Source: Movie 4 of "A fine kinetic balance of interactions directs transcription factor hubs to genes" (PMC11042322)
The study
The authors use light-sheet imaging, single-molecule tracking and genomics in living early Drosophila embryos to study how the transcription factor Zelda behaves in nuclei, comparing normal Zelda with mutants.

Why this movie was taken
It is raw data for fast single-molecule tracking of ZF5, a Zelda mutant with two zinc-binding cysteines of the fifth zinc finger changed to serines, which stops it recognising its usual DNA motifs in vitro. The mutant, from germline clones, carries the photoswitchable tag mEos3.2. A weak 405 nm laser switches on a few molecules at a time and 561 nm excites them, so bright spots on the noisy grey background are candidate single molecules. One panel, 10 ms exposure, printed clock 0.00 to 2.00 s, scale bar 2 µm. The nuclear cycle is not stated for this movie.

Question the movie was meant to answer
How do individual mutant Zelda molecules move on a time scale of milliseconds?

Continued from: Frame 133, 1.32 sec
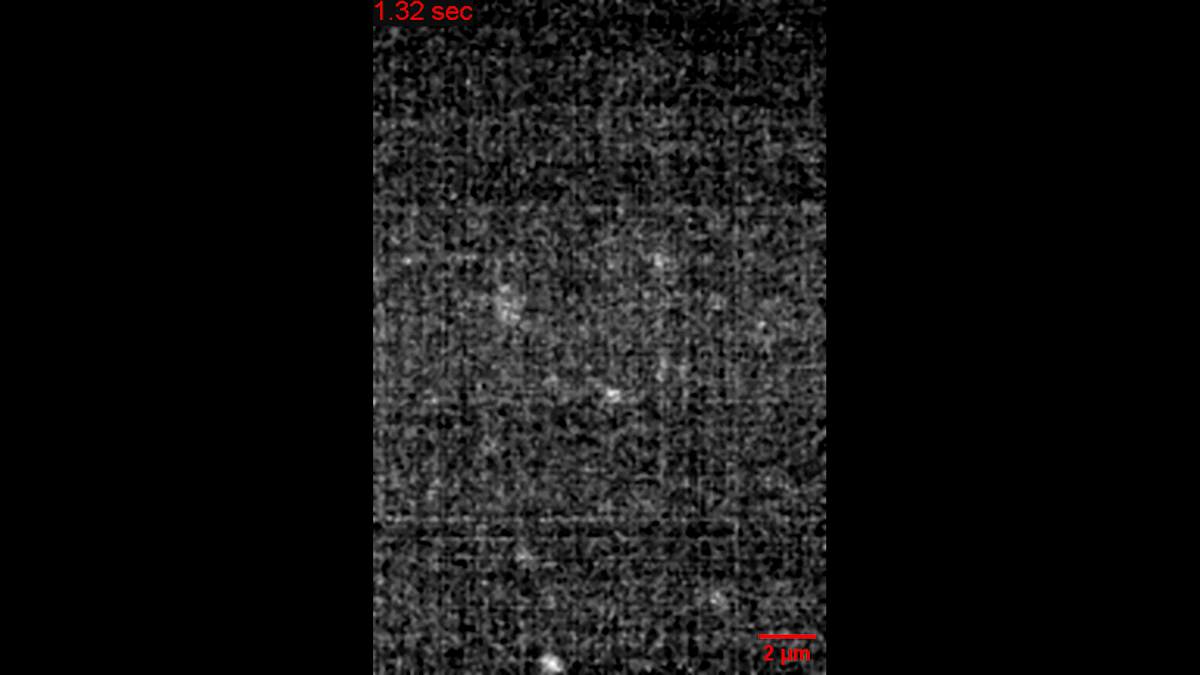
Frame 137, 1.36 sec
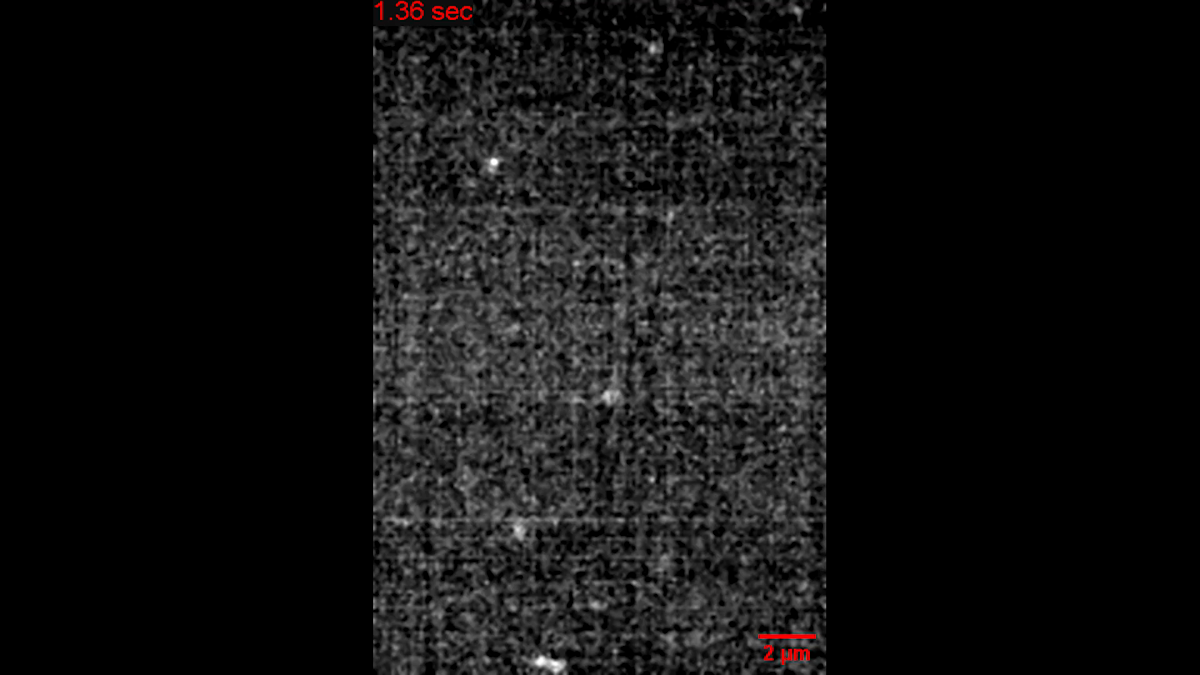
ZF5 holds a steady position again mid-field, where one molecule stays within about 0.15 µm from 1.32 to 1.36 s. Diffusion at 1 µm²/s would carry it about 0.4 µm in that time, so it was probably held on chromatin. It dims at 1.35 s and looks broader at 1.36 s, which could mean blinking, axial movement or the start of release.

At the lower edge, signal resolves into two spots 0.4 to 0.7 µm apart from 1.33 s, each shifting only about 0.2 µm or less. They are probably two molecules held close together, so the single spot at 1.32 s, and the hold assigned to it, may already have mixed both. Whether they share a hub cannot be told.

The diffuse patch loses its 1.32 s form within 10 ms, supporting a fast or out-of-focus molecule. Near the opposite end, a molecule shifts about 0.2 µm between 1.35 and 1.36 s, too little to call it held or mobile. The compact molecule below it lights up within about 0.1 µm of the spot held from 1.28 to 1.30 s, after about 50 ms of darkness. Probably the same molecule stayed bound and blinked, though a second one could have taken the site.

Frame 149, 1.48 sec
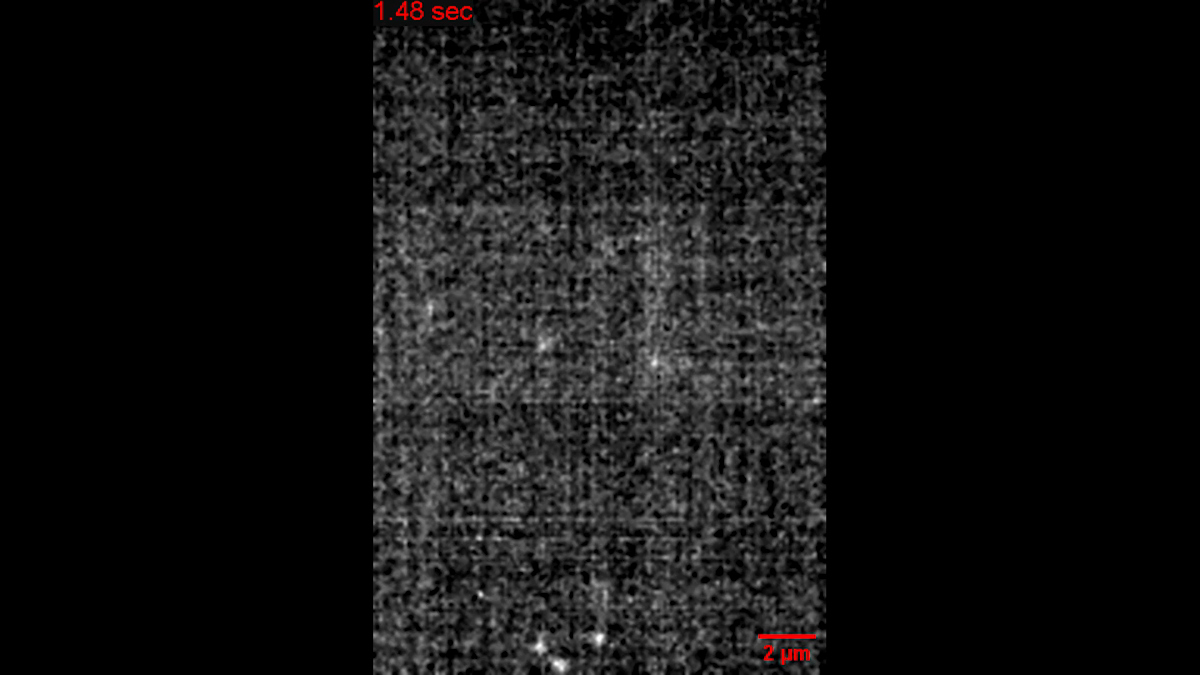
ZF5 again makes short stops at several sites. The compact molecule that lit up again at 1.36 s keeps its place within about 0.1 µm through 1.40 s and is gone by 1.41 s, so it was probably held on chromatin for at least 40 ms; counting its earlier appearance there, one site may have been occupied for about 0.13 s. The earlier mid-field hold ends by 1.38 s, through release, blinking or bleaching.

Left of mid-field, another molecule shifts 0.2 to 0.3 µm per 20 ms from 1.42 to 1.48 s yet stays within about 0.4 µm overall. Because its steps do not add up, its motion looks confined rather than freely diffusing. The signal nearest the opposite end wavers similarly until 1.42 s, dimming at 1.40 s.

At the lower edge, one spot holds from 1.38 to 1.44 s. Signal at 1.46 and 1.48 s then lies within about 0.2 µm of where one member of the earlier pair sat, about 0.8 µm from that spot. The first occupant may have blinked, or a second molecule may have bound there. Two neighbours visible at 1.48 s cannot yet be classified.

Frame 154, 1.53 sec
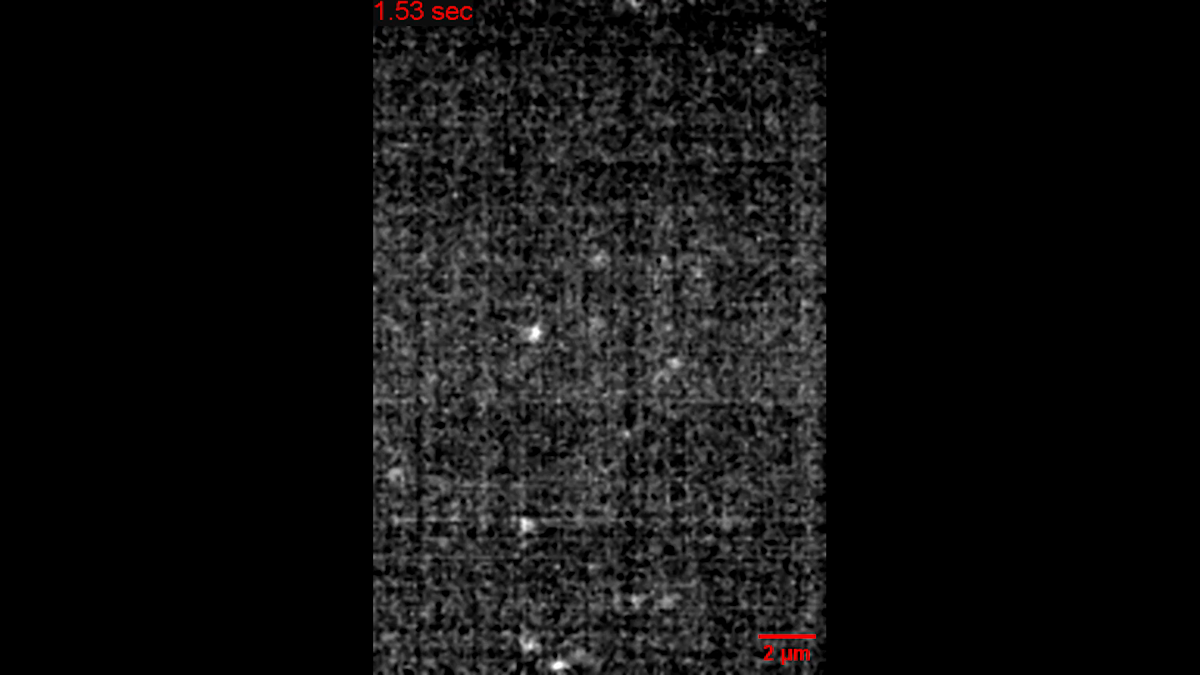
ZF5 molecules cluster again at the lower edge, and the two that could not be classified at 1.48 s now behave like their neighbour, probably all loosely held on chromatin. Signal recurs at three sites within about 0.5 µm each: two persist to 1.53 s, though one is missing at 1.50 s and the other weak at 1.51 s, while the third fades at 1.52 s and is lost. Being visible together, they are at least three molecules, but whether they share a hub remains unknown.

Left of mid-field, the confined molecule still wanders within about 0.5 µm, nearly vanishing at 1.52 s. If it is one molecule, its confinement now spans about 0.1 s. To its right, apparent jumps of 0.7 to 0.9 µm probably mix two molecules, because at 1.52 s a faint spot remains where signal lies at 1.51 and 1.53 s. Farther up, a spot still from 1.51 to 1.52 s is followed by one about 1 µm away: release or replacement.

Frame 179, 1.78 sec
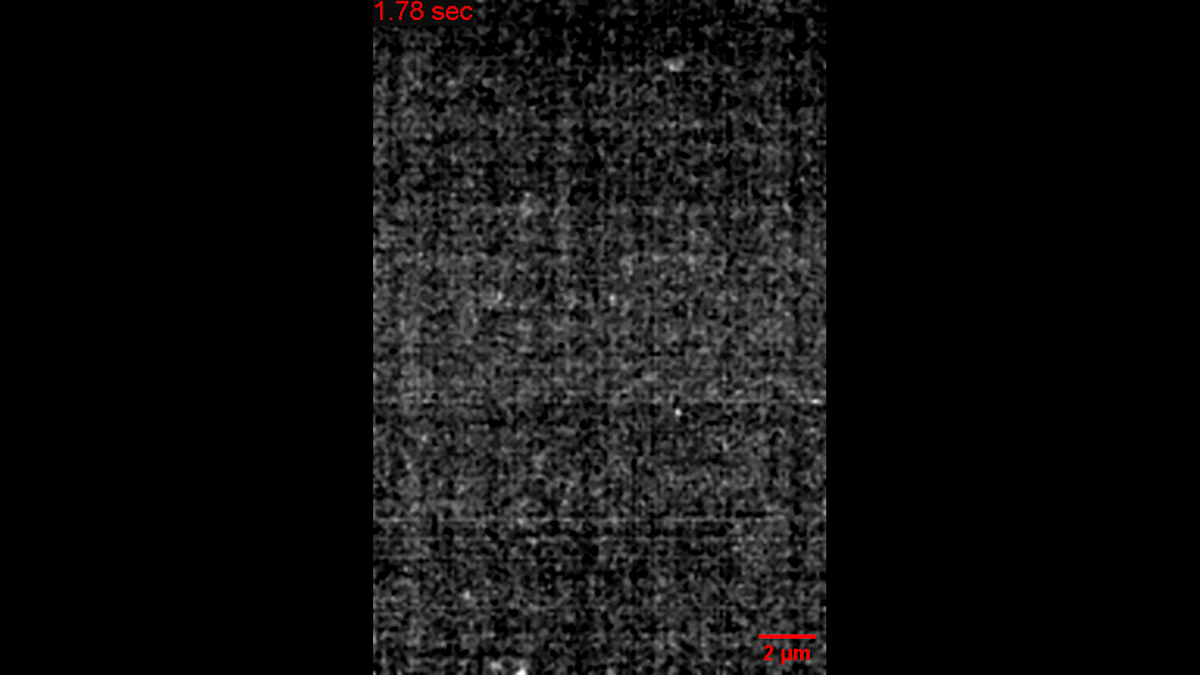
ZF5 molecules at the lower edge outlast 1.53 s by only a few frames. One moves about 0.2 to 0.3 µm per frame to 1.56 s and farther at 1.57 s, while signal at the third, apparently lost site is back by 1.54 s and within about 0.3 µm of its old place until 1.57 s. Both are gone at 1.58 s, so the cluster goes dark or leaves focus. Bleaching or blinking could do this as readily as unbinding. From 1.70 s a spot about 1 µm or more from the old cluster shifts about 0.5 µm, then stays within about 0.25 µm from 1.73 to 1.78 s, probably caught on chromatin. A brighter neighbour appears about 0.9 µm away at 1.78 s.

Right of mid-field, a molecule shifts about 0.5 µm by 1.57 s and is back near its starting point at 1.61 s, more like confined diffusion than a rigid hold. Farther up, another stays within about 0.1 µm from 1.71 to 1.74 s, a short hold. The molecule confined left of mid-field is last seen in place at 1.55 s, with signal near its site again only at 1.61 s.

An elongated, diffuse patch at 1.70 s is probably a fast or out-of-focus molecule. The scarcity of spots from about 1.63 to 1.69 s probably reflects chance photoswitching, not coordinated release. The small bright spot below mid-field at 1.78 s is too new to classify.

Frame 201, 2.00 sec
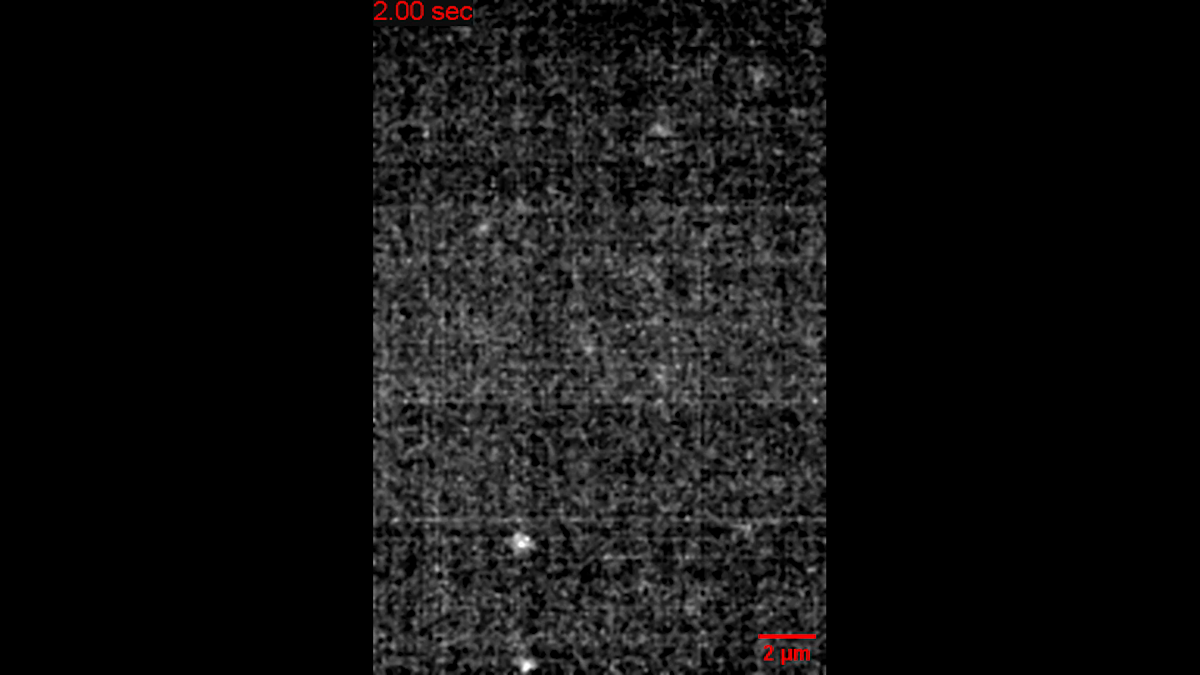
By the end, ZF5 still shows held and moving molecules side by side. The small spot below mid-field, too new to classify at 1.78 s, is dark from 1.79 to 1.81 s. Signal then stays within about 0.6 µm of that site from 1.82 to 1.89 s, flickering and brightest at the end, and is gone at 1.90 s. That fits loose confinement for about 0.07 s or more.

Farther down, another molecule stays within about 0.2 µm from 1.82 to 1.85 s. Nearby, a spot that lights up by 1.96 s moves about 0.3 µm per frame to end about 0.75 µm away at 2.00 s, so it is probably one diffusing molecule rather than the same hold. At the lower edge, signal missing at 1.82 and 1.85 s returns within about 0.4 µm of where the brighter neighbour sat at 1.78 s and persists from 1.95 to 2.00 s, suggesting a repeat visit or blinking. Toward the opposite end, one molecule drifts about 0.6 µm over 0.07 s, as in slow diffusion.

With finger five damaged, molecules therefore still stop, probably on chromatin. How long they stay bound cannot be read here, because bleaching ends most bound tracks in such fast films (PMC6307861). Whether stops are rarer or shorter than in normal Zelda needs many tracks from both proteins and longer exposures.

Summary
Zelda normally searches nuclei by diffusing, touching DNA briefly and binding its motifs for longer. It is known to bind motifs even within nucleosomes, helping the zygotic genome switch on. ZF5 cannot fold its fifth zinc finger properly, yet individual molecules still showed varied motion. The first bright molecule kept its place from 0.00 to 0.06 s, and another from 0.12 to 0.24 s, probably on chromatin. From 0.42 to 0.45 s a molecule instead moved 0.2 to 0.3 µm per frame. One probable molecule paused from about 0.52 s, moved almost 1 µm between 0.59 and 0.69 s, then slowed again and stayed confined until 0.84 s. Lower-edge signal lasted from about 0.69 to 0.99 s with a dim spell, the longest candidate hold. A compact molecule held at 1.28 to 1.30 s lit up again at the same place from 1.36 to 1.40 s, probably blinking while bound. At least three molecules gathered at the lower edge around 1.48 to 1.53 s, and the last went dark or left focus after 1.57 s. Held and moving molecules were still present side by side at 2.00 s. Changing spot numbers probably reflect chance photoswitching, blinking and loss from focus, because most ZF5 stays dark.

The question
The movie answers this partly. Mutant molecules range from nearly still for tens of milliseconds, through confined or slow motion, to faster motion that blurs them or carries them out of focus. Among 43 tracks long enough to estimate, 13 spread at under 0.3 µm²/s and 16 at over 1 µm²/s; fast molecules are under-counted because they leave view quickly. Holds are clearest at 0.00–0.06, 0.12–0.24, 0.48–0.53 and 1.36–1.40 s. Slow motion is clear at 0.19–0.28 and 0.42–0.45 s, at roughly 1 to 2 µm²/s. Confined motion is suggested at 1.42–1.53 s, and fast motion mainly by fleeting patches such as that at 1.32 s. Residence times cannot be read here: in comparable 10 ms films of normal Zelda most bound molecules bleach before unbinding, although its specific binding lasts about 5 to 6 s and about half its molecules are immobile (PMC6307861). In the single matching normal-Zelda film, linked spots took steps with a median of 0.15 µm per 10 ms, against 0.12 µm here. Two single films cannot show a difference; many tracks from several embryos are needed.

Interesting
1. ZF5 signal recurs within about 1 µm of one lower site at 0.48, 1.23 and 2.00 s, and along the lower edge after 0.69 s. Across the whole film, tracks starting more than 0.5 s apart fall within 1 µm of each other about 2.7 times as often as when positions are shuffled, and the normal-Zelda film shows about twice. This favours preferred regions, which could be nuclei themselves, parts of chromatin, hubs, slowly blinking molecules, or better illumination or focus. My confidence in preferred regions is moderate, in hubs low. Density maps with a nuclear marker and a hub label would test it.

2. One molecule may pause, diffuse and pause again within a nearly continuous track (0.52–0.84 s), suggesting repeated short sampling of chromatin. Confidence is moderate. Many such tracks analysed with a state-switching model, at sparser activation, would test it.

3. A molecule left of mid-field wanders within about 0.5 µm (1.42–1.53 s), its steps not adding up. It could be trapped by weak disordered-region contacts or attached to mobile chromatin. Confidence is moderate for confinement, low for cause. Tracking ZF5 without those regions, alongside labelled histones, would help separate these.

